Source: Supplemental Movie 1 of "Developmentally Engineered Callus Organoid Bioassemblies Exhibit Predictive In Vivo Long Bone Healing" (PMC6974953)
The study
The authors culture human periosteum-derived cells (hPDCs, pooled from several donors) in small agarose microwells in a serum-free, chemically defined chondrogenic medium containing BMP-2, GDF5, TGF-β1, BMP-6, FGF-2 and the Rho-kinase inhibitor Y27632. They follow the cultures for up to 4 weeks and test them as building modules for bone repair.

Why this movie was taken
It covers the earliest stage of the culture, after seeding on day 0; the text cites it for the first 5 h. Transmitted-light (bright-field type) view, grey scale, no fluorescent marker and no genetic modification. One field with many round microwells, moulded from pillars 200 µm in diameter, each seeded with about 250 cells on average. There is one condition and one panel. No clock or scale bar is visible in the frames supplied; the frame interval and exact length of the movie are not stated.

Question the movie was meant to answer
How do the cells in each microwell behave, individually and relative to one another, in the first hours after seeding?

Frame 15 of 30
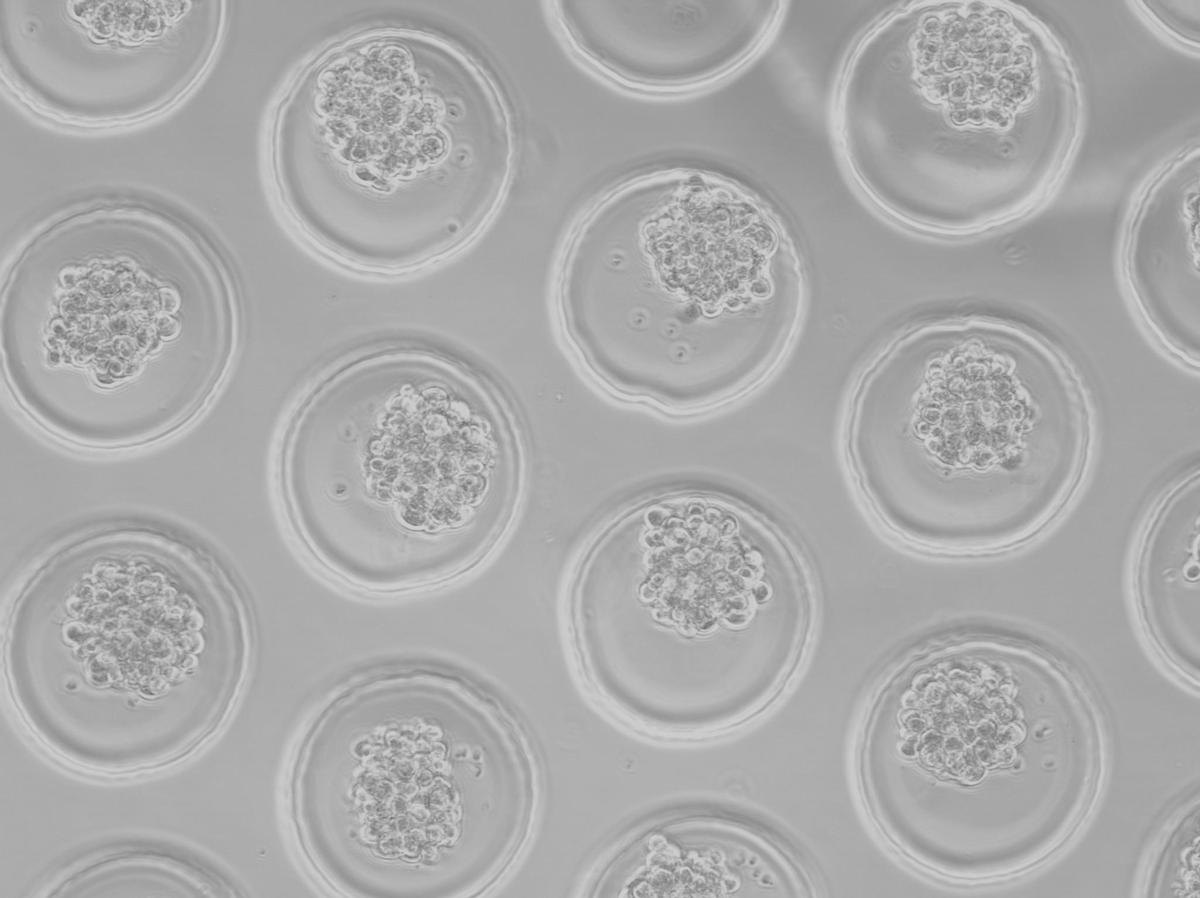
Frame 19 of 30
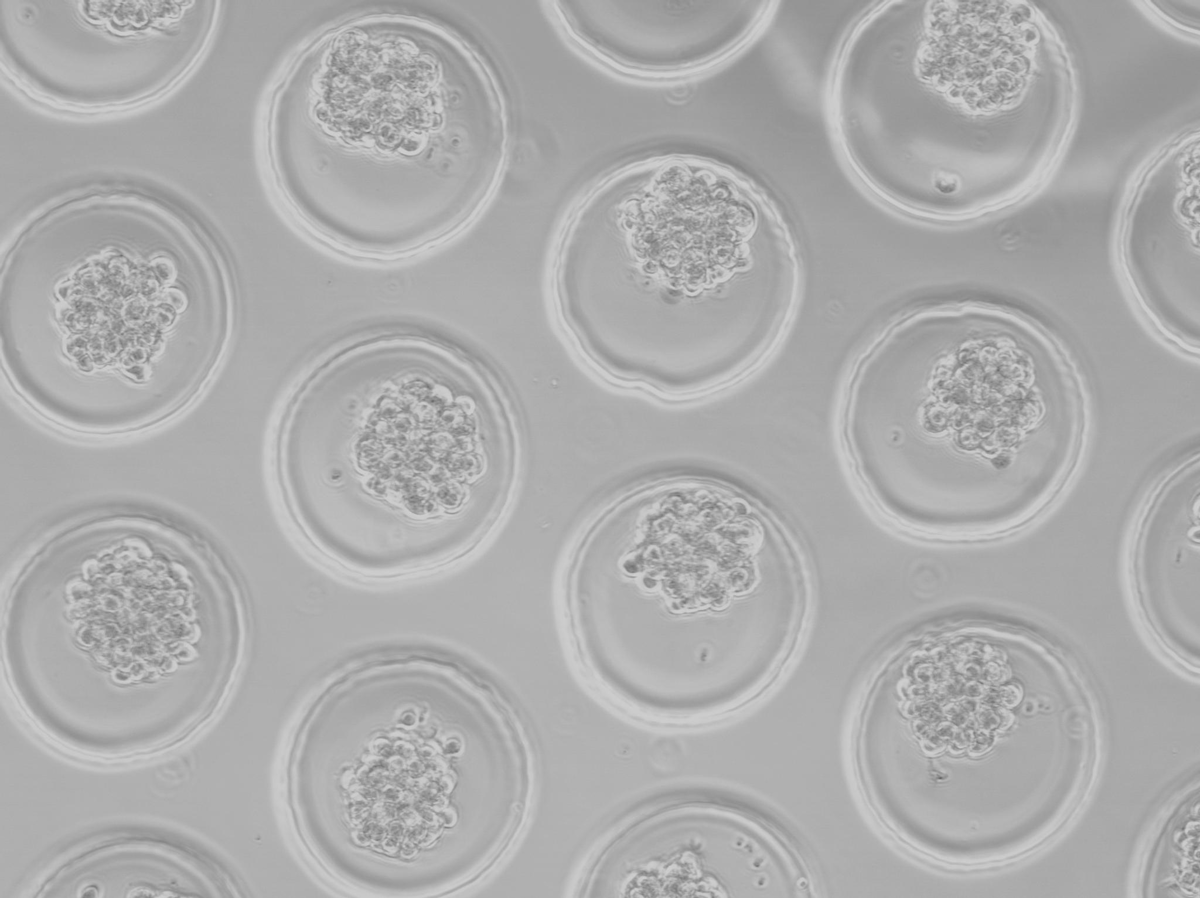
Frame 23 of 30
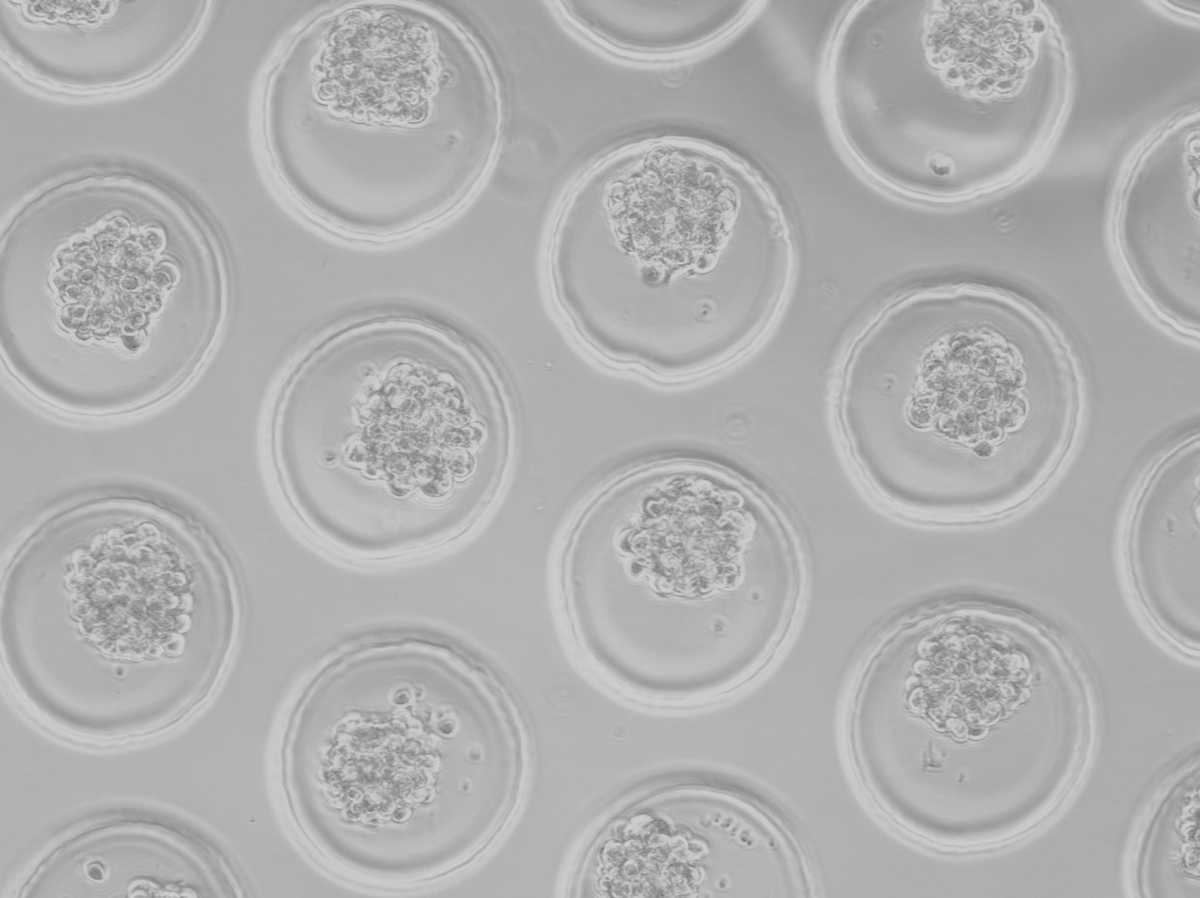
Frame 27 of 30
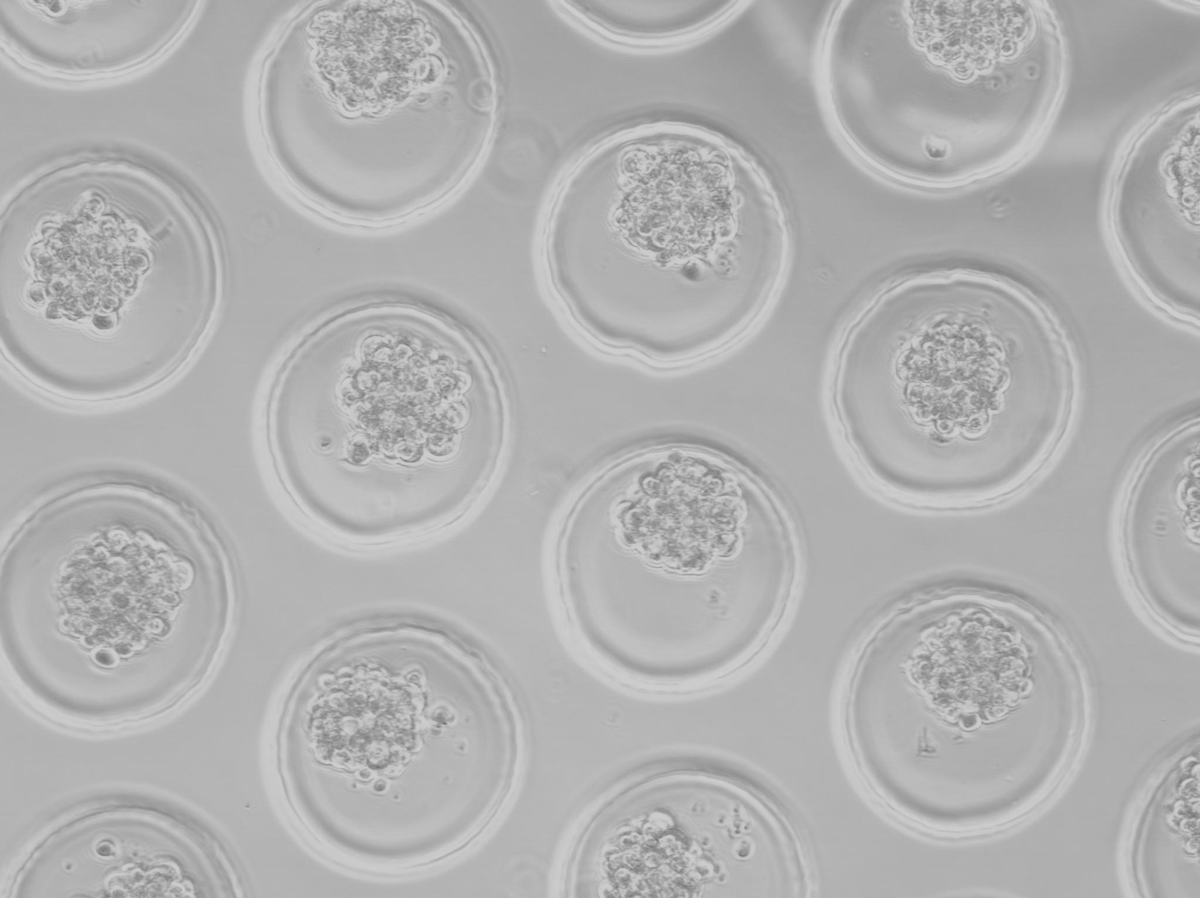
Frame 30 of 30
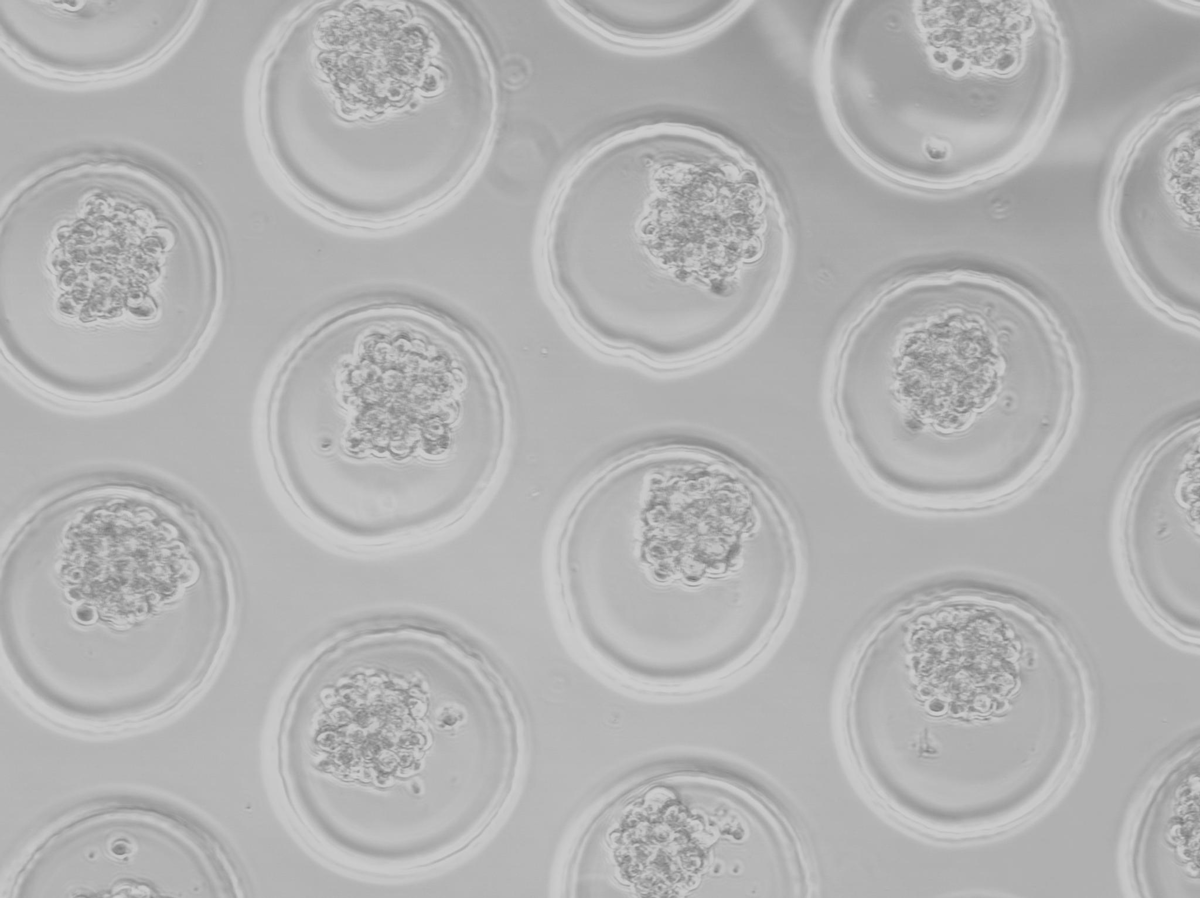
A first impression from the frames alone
A lone cell settles against the wall opposite the group and stays, which argues against uniform tilt. Seen: a round body comes into focus below the group around frames 16-17. A round body, probably the same one, lies by the far wall at frame 18 and keeps that place to frame 30, while the group stays near the opposite wall. The notes leaned toward drift or tilt for the off-centre groups. Inference: tilt or steady one-way flow should push a free round cell the same way as the group. Either the group moved by its own traction, circulation carries objects at different heights in opposite directions, or the cell stuck to the agarose or was trapped by a dip in the floor.

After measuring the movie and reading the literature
Stray body stuck at a microwell wall
In one microwell a stray body appears at the wall opposite the cell group and then stays put, but it is probably not the free cell seen just before it, and because it does not move it cannot show whether the dish was tilted.

The question was whether a lone cell, resting opposite the group in the upper-right microwell, argues against dish tilt as the cause of off-centre groups.

What cannot be tested comes first. There is no height map, tilt reading, bead control or clock, and the key change happens between two frames.

The resting body is real, in one of ten measured wells. In 13 of 13 frames from 18 to 30 it keeps its place to within 2-3 pixels of the well rim while the stage moves about 35. Its image correlation is 0.96-1.00, like a fixed mark and unlike patches of the living group. So it does not move, and it is probably stuck or lodged. Whether it is alive is unknown.

Its link to the earlier free cell is doubtful. A ring-like cell below the group in frames 16-17 moves about 17 pixels toward the group. In frame 17 a second, blurred object is already at the wall. That patch matches background in 9 of 9 aligned earlier frames, then rises to three times its control in frame 17 and more than four times in frame 18. The blur lies about 22 pixels from the later body, the ring about 45. Two bodies are therefore more likely than one, at about 75%. Against this, the blur does not resemble the later body in a template match, and the ring cell is not found again in frames 18-19. Identity rests on place and timing. That the ring cell joined the group is inferred.

A body that arrives beside a wall and stays says nothing about tilt. Bright crescents that move with this well hint at uneven agarose, without height data.

The groups are a better, though limited, witness. In 10 of 10 wells the group ended further up the image than it began, by 5 to 38 pixels. In the nine wells not cut by the edge the mean move is 4 pixels right and 25 up, with direction coherence 0.88. A shared cue such as tilt, slow flow or plate motion is favoured, but which one is untested, and this is one field. Evidence for individual movement also stands: steps are uncorrelated between wells, and sideways moves run both ways. The one other loner is mobile and sits on the up-image side.

The paper cites the movie only for self-assembly; figures 1, 2 and S1 do not plot position. Figure S1c shows loose cells beside day 0 clusters, without comment. The nearest opened paper, PMC10419262, already describes random placement on flat agarose floors and satellites that stay apart. The finding is ordinary, and its inference probably rests on mistaken identity.

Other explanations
1. Same body rolls from below the group to the wall between frames 17 and 18 (about 20%). For: similar size, adjacent frames, and the blur does not resemble the later body. Against: it must reverse direction and cover about 45 px while a separate wall object vanishes in the same gap.
2. Circulation carries objects at different heights in opposite directions (about 5%). For: free bodies come and go. Against: of two moving free bodies tracked relative to their rims, both moved up-image, as the groups did (ring; lower-left loner); the wall body does not move at all.
3. Own traction as the main cause of the off-centre groups, without a shared cue (about 25%). For: frame-to-frame steps are uncorrelated between wells (mean pairwise r -0.025 in x and -0.028 in y, inside the shuffle range), sideways moves run from -26 to +26 px, one well moves only 5 px up, and 2 of 9 wells are level or below the mid-line for long spells. Against: 10 of 10 net moves share the up-image direction. A constant slope would not give correlated steps, so the zero correlation does not exclude it.
4. Trap in the floor versus adhesion: not separable here; both are within the preferred account.
5. Dirt on the optics: excluded, the body follows the well during stage drift.
6. The shared group shift is only focus or stage parallax: unlikely. A 13 px mean shift occurs over frames 1-10, when the stage shifts little in net terms, and the still wall body shifts only 2-3 px against the rim from frame 18 to 30.

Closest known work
PMC10419262 (opened by keyword), nearest: tumour spheroids in 2 mm agarose wells. Same: clusters in flat-bottomed wells lie at random places; added cells and small satellites may join the main group or stay apart up to 48 h. Different: ten-fold wider wells, tumour cells, second batch added on purpose, no single stuck body.
PMC6023212 (opened by keyword; overlapping authors): hPDCs in the same type of agarose wells, imaged every 5 min for 16 h, more than 700 aggregates. Same: cells, wells, stage. Different: shape and area are measured; passages returned do not report group position, stray cells or tilt.
Left as new: nothing of weight, only the particulars of one stuck body. Other search results were seen as titles and openings only.

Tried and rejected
Wall blur as noise: rejected, it appears in 0 of 9 aligned frames 8-16 and is 3 times control in 17. Linking blur to body by appearance: failed (0.65 against background 0.67), so not claimed. Finding the ring cell again in frames 18-19: failed (0.45 and lower), so its joining the group is only inferred. Lower-left loner as a repeat: rejected, it is mobile (about 30 px right from frame 24 to 30 and 11 px up, relative to its rim) and on the up-image side. Shared jolts: step correlations near zero. Upper-right group offset after about frame 18 is cut by the image edge and left out of the coherence figure. Group outlines are threshold-based; single-frame offsets may be off by several pixels.

